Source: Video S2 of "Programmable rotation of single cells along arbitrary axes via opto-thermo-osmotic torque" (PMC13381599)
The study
The authors use patterned 660 nm laser light on a glass slide carrying gold nano-islands coated with bovine serum albumin. The light heats the surface locally, and they test whether the resulting fluid flow and the optical forces can control the orientation and motion of single cells and particles without contact.

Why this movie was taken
It tests the method on an elongated cell. One unmodified budding yeast cell (Saccharomyces cerevisiae, from active dry yeast) is suspended near the surface in water with 5% polyethylene glycol, in a chamber 120 µm high. During the recording a spatial light modulator changes the laser between a single Gaussian spot and a half-ring; nothing is moved mechanically. Single panel, transmitted-light view through a 60x oil objective with a CCD camera; no fluorescent marker, so colour carries no information. The text describes about 80 s of recording. No clock or scale bar is visible in the frames supplied; the authors model the cell as an ellipsoid with axes given as 2.45 and 1.7 µm.

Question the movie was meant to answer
How do the cell's outline, orientation and internal features change over time, if at all, and does this differ between the illumination patterns?

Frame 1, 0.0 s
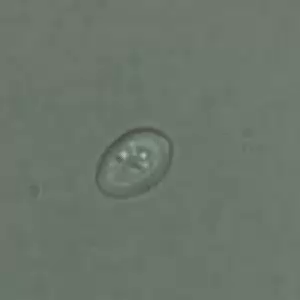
The subject is a single budding yeast cell, a walled and non-motile fungus. Its wall of glucan, mannoprotein and a little chitin is held taut by turgor and fixes its ovoid shape. Yeast has no flagella and does not crawl, so any turning or travel in this movie must come from Brownian motion, fluid flow or optical force. Growth and budding take tens of minutes or more, too slow to reshape the cell in about 80 s. The experiment asks whether heat-driven flow and light can turn this elongated body, and whether a half-ring acts differently from a single spot.

The cell now lies with its long axis largely in the image plane, since its outline is clearly oval, close to the modelled proportions. The continuous, smooth rim suggests an intact wall, and no bud is evident, although viability cannot be judged without a stain. Refractive-index differences reveal several compact bright bodies near the middle, probably lipid droplets or other dense granules, and a smoother area toward one end that may be vacuole. These asymmetric contents can serve as landmarks: in-plane rotation should carry them round with the outline, whereas rolling or tilting should change their focus, their arrangement and the apparent elongation. The frame does not reveal which laser pattern is on.

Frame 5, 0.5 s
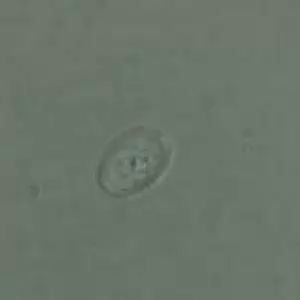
The cell has probably moved along the optical axis, perhaps also rolling about its long axis, while barely shifting in the image plane. The dark rim fades within the first 0.2 s and only partly returns, yet the oval keeps nearly the same size and direction, so the turgid wall has not deformed and there is little in-plane turning or end-over-end tilt. The fixed speck beside the cell cannot show whether the cell moved or the focus did: the same specks surround a different cell in the alga recording of this study, so they probably lie on the optics.

The bright central bodies change arrangement and then lose contrast, leaving a dark slit beside a fainter patch. Granules in crowded yeast cytoplasm generally diffuse too slowly to be reshuffled this quickly, so they were more likely carried round with the whole cell or passed out of focus. Focus change alone could explain much of this, so rolling remains unproven. Heat-driven flow or optical force could be responsible, but the active laser pattern is not visible.

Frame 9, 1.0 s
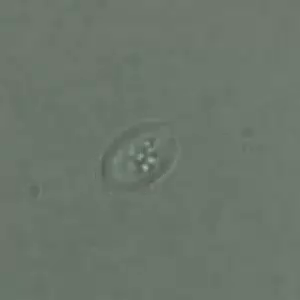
The yeast cell is probably rolling about its long axis, perhaps with some tilt or axial movement, while its long axis keeps nearly the same direction in the image plane. The granules first regain contrast as scattered spots, then appear as a tight cluster of bright bodies with dark surrounds. The outline also changes from a smooth oval to a more lemon-like profile with angular ends, while the cell's centre shifts by less than a tenth of its length.

A walled, turgid cell should not reshape within a fraction of a second, so the new profile is more likely another side of a slightly asymmetric body. The angular ends could be poles carrying birth or bud scars, but this is a guess, and defocus may exaggerate them. Together, the outline and granule changes strengthen the case for rolling over focus change alone. Flow or optical torque could drive it; one brief change cannot exclude Brownian motion.

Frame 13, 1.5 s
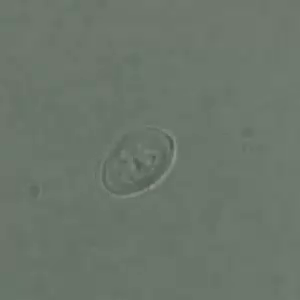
The yeast cell probably keeps rolling about its long axis, with some tilt or axial movement, and again shows a smooth oval side. Most of the change comes within 0.2 s: the tight granule cluster gives way to a few weaker spots and the angular ends disappear. The granules then rearrange into a dark central slit with patches on either side, and the view almost settles. The wall is now sharp along one flank and the adjoining pole but faint along the opposite flank, as expected if the two sides lie at different heights.

The reversible outline confirms that the turgid wall did not reshape. It also weakens the scar idea, since defocus could have made those ends. The slit recalls the view at 0.5 s, hinting at repeated rolling or rocking, though one recurrence cannot establish a period. The long axis turns at most slightly in the image plane and the centre barely shifts, so the cell is held in place or drifting little. The driving force remains unresolved.

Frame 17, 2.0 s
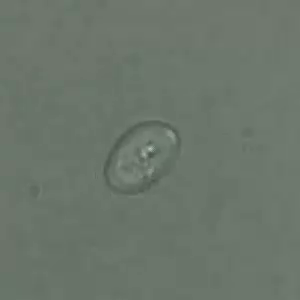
The yeast cell turns quickly to another side and then pauses, probably by rolling about its long axis while also moving axially. By 1.8 s the slit is replaced by a brighter granule group, with a faint wall. By 1.9 s the outline is a rounded oval again, and it barely changes afterwards.

The flank that was faint is now the clearer one, while the formerly sharp flank has blurred, as expected if the two sides exchanged heights. However, the wall's edge has also reversed from bright to dark, which implies a change in its distance from focus, so axial movement past a fixed tilt remains an alternative. The granule group resembles the cluster at 1.0 s only loosely, so no view has clearly returned. A full roll, and its direction, therefore remain undemonstrated.

The bright patch beneath one pole may be a peripheral body or light focused by the curved end. The long axis hardly turns, and the centre shifts by less than a tenth of the cell's length.

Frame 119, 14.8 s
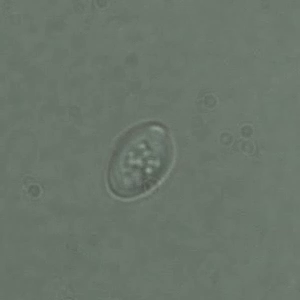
The yeast cell is still turning in place nearly 13 s later, most likely by rolling about its long axis while the two ends also tilt. Granule views seen at 4.25–4.5 s return in the same order at 11.0–11.25 s. Such a return fits a rigid cell rolling round, and is not expected from refocusing or from granules mixing at random. The roll is uneven, with fast changes separated by brief pauses, and from about 7.8 to 10.3 s the whole rim turns dark and then recovers, probably a temporary change in the cell's height. In the last 2 s its granules pass from dim specks through a dark slit to several separate bright bodies, and the rim reverses contrast at one pole before the other, which fits tilt.

Persistent, large reorientation at a nearly fixed position is hard to explain by Brownian motion alone and suggests a sustained torque plus confinement, from flow, light or both. The active laser pattern still cannot be identified.

The long axis finishes roughly 10° from its earlier direction, mostly changing in the last half second, so this may be wobble. The oval keeps its proportions and shows no bud. The bright polar patch is absent while that pole's rim is bright and appears when the rim turns dark, favouring light focusing over a peripheral body. Dark texture at one flank stays put as the granules move, so it is outside the cell.

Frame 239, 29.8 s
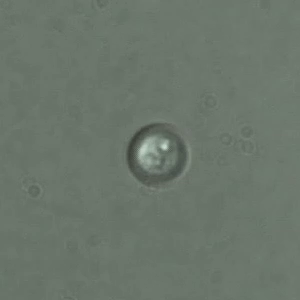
The yeast cell is now tumbling end over end, a different motion from the rolling about its long axis inferred earlier. The change is abrupt: near 20 s the side-on cell tilts strongly within about 0.25 s, stands on end, and then passes end-on roughly every 1.9 s. In the last 2 s it goes from end-on to side-on and back to end-on, so its profile changes from circle to oval to circle. At its longest, the oval is about 1.4 times as long as wide, matching the modelled axes, and its width is close to the circle's diameter. A rigid, walled ellipsoid turning in place explains this without any deformation.

Rim contrast at one pole reverses as the cell passes side-on, suggesting that this pole crosses the focal plane and the cell completes a half-turn instead of rocking back. A revolution then takes roughly 4 s. The end-on views also show different granule arrangements, as expected from opposite poles.

As tumbling began, the cell moved about a fifth of its length to a new site and stayed there, so confinement persists. An abrupt change of both torque axis and resting place is what a new laser pattern would produce, but the pattern itself is not visible.

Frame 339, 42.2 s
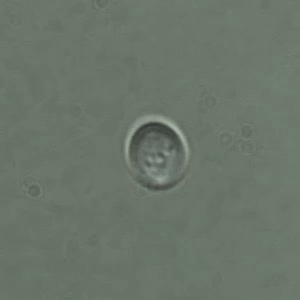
The yeast cell is still tumbling end over end at nearly the same spot as 12 s earlier, so a torque about an axis close to the image plane probably persists. The rate is not constant: most half-turns take about 2 s, but one, from 32 to about 35 s, takes more than 3 s. In the last 2 s its profile goes from a side-on oval, about 1.4 times as long as wide, to a circle in roughly 1 s. It stays nearly round for about half a second, then begins to lengthen.

Before the end-on view one side carries a bright rim; afterwards that side is dark and blurred, as in earlier half-turns, which fits the cell turning on through vertical. In the final quarter second the view jumps: a bright rim appears on the opposite side and the granules match no earlier stage of the tumble well. This is more abrupt than steady turning and suggests a sudden shift in height or in the torque, though a single view cannot tell a new motion from a passing jolt.

The projected long axis leans to opposite sides before and after, suggesting wobble. The clustered granules largely keep their arrangement from side-on into the tilt, so they turn with the cell. Shear from heat-driven flow or optical torque could drive the tumbling.

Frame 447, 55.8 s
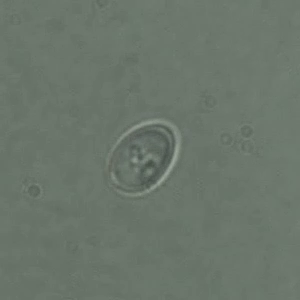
The yeast cell has left end-over-end tumbling and is again most likely rolling about its long axis. Tumbling ended at about 42 s. Over the next 3 s the cell lay down slowly and returned to the site it held before tumbling. Until about 49 s it then hardly turned, while its rim became broader and brighter, as if it were rising or sinking away from focus. Rolling resumed unevenly at about 49 s and became fast from 51 s. A stage with confinement but little turning shows that trapping and torque can be separated, and may mark a different laser pattern, although none is visible.

In the last 2 s the outline stays an oval, roughly 1.4 times as long as wide. At 29.8 s that was long enough for it to pass from end-on through side-on and back. Meanwhile its central granules change repeatedly from a compact group to separated spots to a slit-like pattern, too quickly for ordinary movement within cytoplasm, and one view partly returns after about 1.75 s, perhaps one revolution.

One pole becomes pointed, then smooth again. A rigid, slightly asymmetric wall showing different sides explains this; a scar remains only a guess. The long axis also swings roughly 15–20° in the image plane, and rim contrast at the poles varies, so the roll includes wobble. The torque now acts along the long axis, but the motion cannot be assigned to spot or half-ring.

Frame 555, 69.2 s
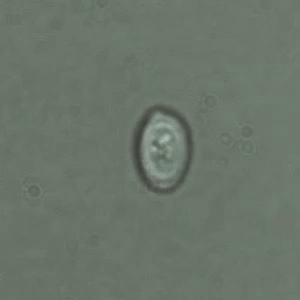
The yeast cell switches from rolling about its long axis to end-over-end motion, so the torque axis has moved away from the long axis again. Until about 67 s the same granule views return in the same order every 1.25–1.75 s, and one pole looks pointed each time the same side comes round. That is steady one-way rolling at roughly 35–50 revolutions per minute. The views are nearly identical after several turns, so the granules are carried round with the wall.

After a brief stall near 67.3 s one pole's rim darkens, and within about half a second the cell stands on end and looks round. It takes another second or so to lie down again. The pole that differed most from the rest of the rim is followed by a strongly defocused one on the opposite side, favouring passage through vertical over rocking back.

The cell regains an oval about 1.4 times as long as wide, so its wall has not deformed. However, its long axis now points roughly 50° from before. The whole rim has changed from bright to dark, so the cell has probably also changed height, unless the focus was adjusted. It has shifted sideways by roughly a quarter of its length, back to the site where it tumbled before.

A laser-pattern switch altering flow or optical torque could explain this abrupt transition, but no pattern is visible, and a single flip does not establish sustained tumbling.

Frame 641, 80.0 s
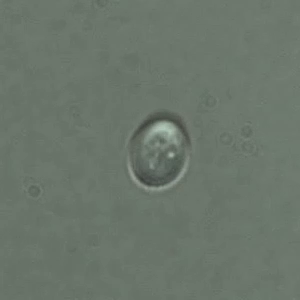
The yeast cell is now tumbling end over end again, and the flip at 69.2 s was part of this: since then it has passed end-on about every 2.1 s without returning to rolling. In the last 2 s it goes from a tilted oval to end-on and round, to side-on at about 1.4 times as long as wide, then tilts again. One end's bright rim becomes dark and blurred after the end-on view, then bright again after side-on. That order fits continued turning in one direction, not rocking. This last half-turn takes just under 2 s, slightly faster than the average.

A bright granule near one flank holds its place through end-on, as expected if it lies close to the rotation axis. The cell's centre has barely moved since 69.2 s, so torque and confinement persist together. Both the site and the dark-rimmed appearance repeat those of the first tumbling spell, which points to the same driving condition being restored.

Over 80 s the walled cell shows no lasting deformation or budding; outline and granules change with viewing angle. An asymmetric half-ring could plausibly drive tumbling through sheared flow or optical torque, but no pattern is visible to assign it.

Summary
A walled, non-motile yeast cell is turned by external torque while held near one place. Its turgid wall keeps it a rigid, slightly asymmetric ovoid, so the apparent shape changes are changes of view. From 0 to about 20 s the cell keeps its long axis near the image plane and rolls unevenly about it, with wobble and brief pauses. At about 20 s, within a fraction of a second, it changes to end-over-end tumbling, passing end-on about every 2 s, so a revolution takes roughly 4 s. Tumbling ends near 42 s. The cell then lies down over about 3 s and hardly turns until about 49 s, while its rim broadens as if its height were changing. Rolling restarts at 49 s and from 51 to 67 s is regular and one-way, at 1.25–1.75 s per revolution. At about 67.5 s tumbling resumes and lasts to 80 s. Each motion has its own site: the cell sits about a fifth of its length away when tumbling, and returns to the same two sites on the second round. Trap position and torque axis therefore change together.

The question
The movie answers this partly. The outline alternates between oval and round during tumbling but stays oval during rolling and the quiet spell, with no lasting deformation or bud. Granules rearrange in both modes because the cell presents different sides: during regular rolling the same views return in the same order, almost unchanged. Rolling is therefore nearly as secure as tumbling, at least from 51 to 67 s; in the first 2 s it is only probable. Sharp mode changes near 20, 42, 49 and 67.5 s, each mode's recurrence, and two reproducible sites are what switching patterns would produce. However, neither the light pattern nor a switching record is visible, so no mode can be assigned to spot or half-ring. Apparent height changes could also include refocusing, since the fixed specks are probably on the optics.

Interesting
1. The cell rolls about its long axis, although a uniform ellipsoid of revolution offers light little grip about that axis. In the authors' recording on bare glass (Video S4), a yeast cell under a half-ring stands up on end and then stays there with its contents nearly still. This suggests that light alone can orient a cell, while continuous turning needs the heated gold surface and probably its flow. Confidence is high that it rolls and moderate for flow as the driver, because the control is one different cell. Varying absorption at constant light power, with tracer particles and smooth ellipsoidal beads, would test this.

2. The granules travel with the wall and keep their mutual arrangement: a view at 52.5 s returns almost unchanged at 66.0 s, after about nine rolls. This suggests that the cytoplasm holds them firmly for at least 13 s. In other work, yeast cytoplasm entering dormancy becomes more solid-like and its organelles less mobile (PMC4850707), which may apply to rehydrated dry yeast in nutrient-free medium. Confidence is high for co-rotation and low for the cause, since large granules diffuse slowly in active cells too. Lipid-droplet staining and tracking in the cell's own frame, with and without glucose, would test it.

3. The outline survives 80 s of local heating, so there is no visible wall collapse or gross shrinkage. Confidence is high for shape, but survival is unknown, since dead cells can keep their walls. Propidium iodide, a heat-shock reporter and regrowth after exposure would show whether the cell is harmed.

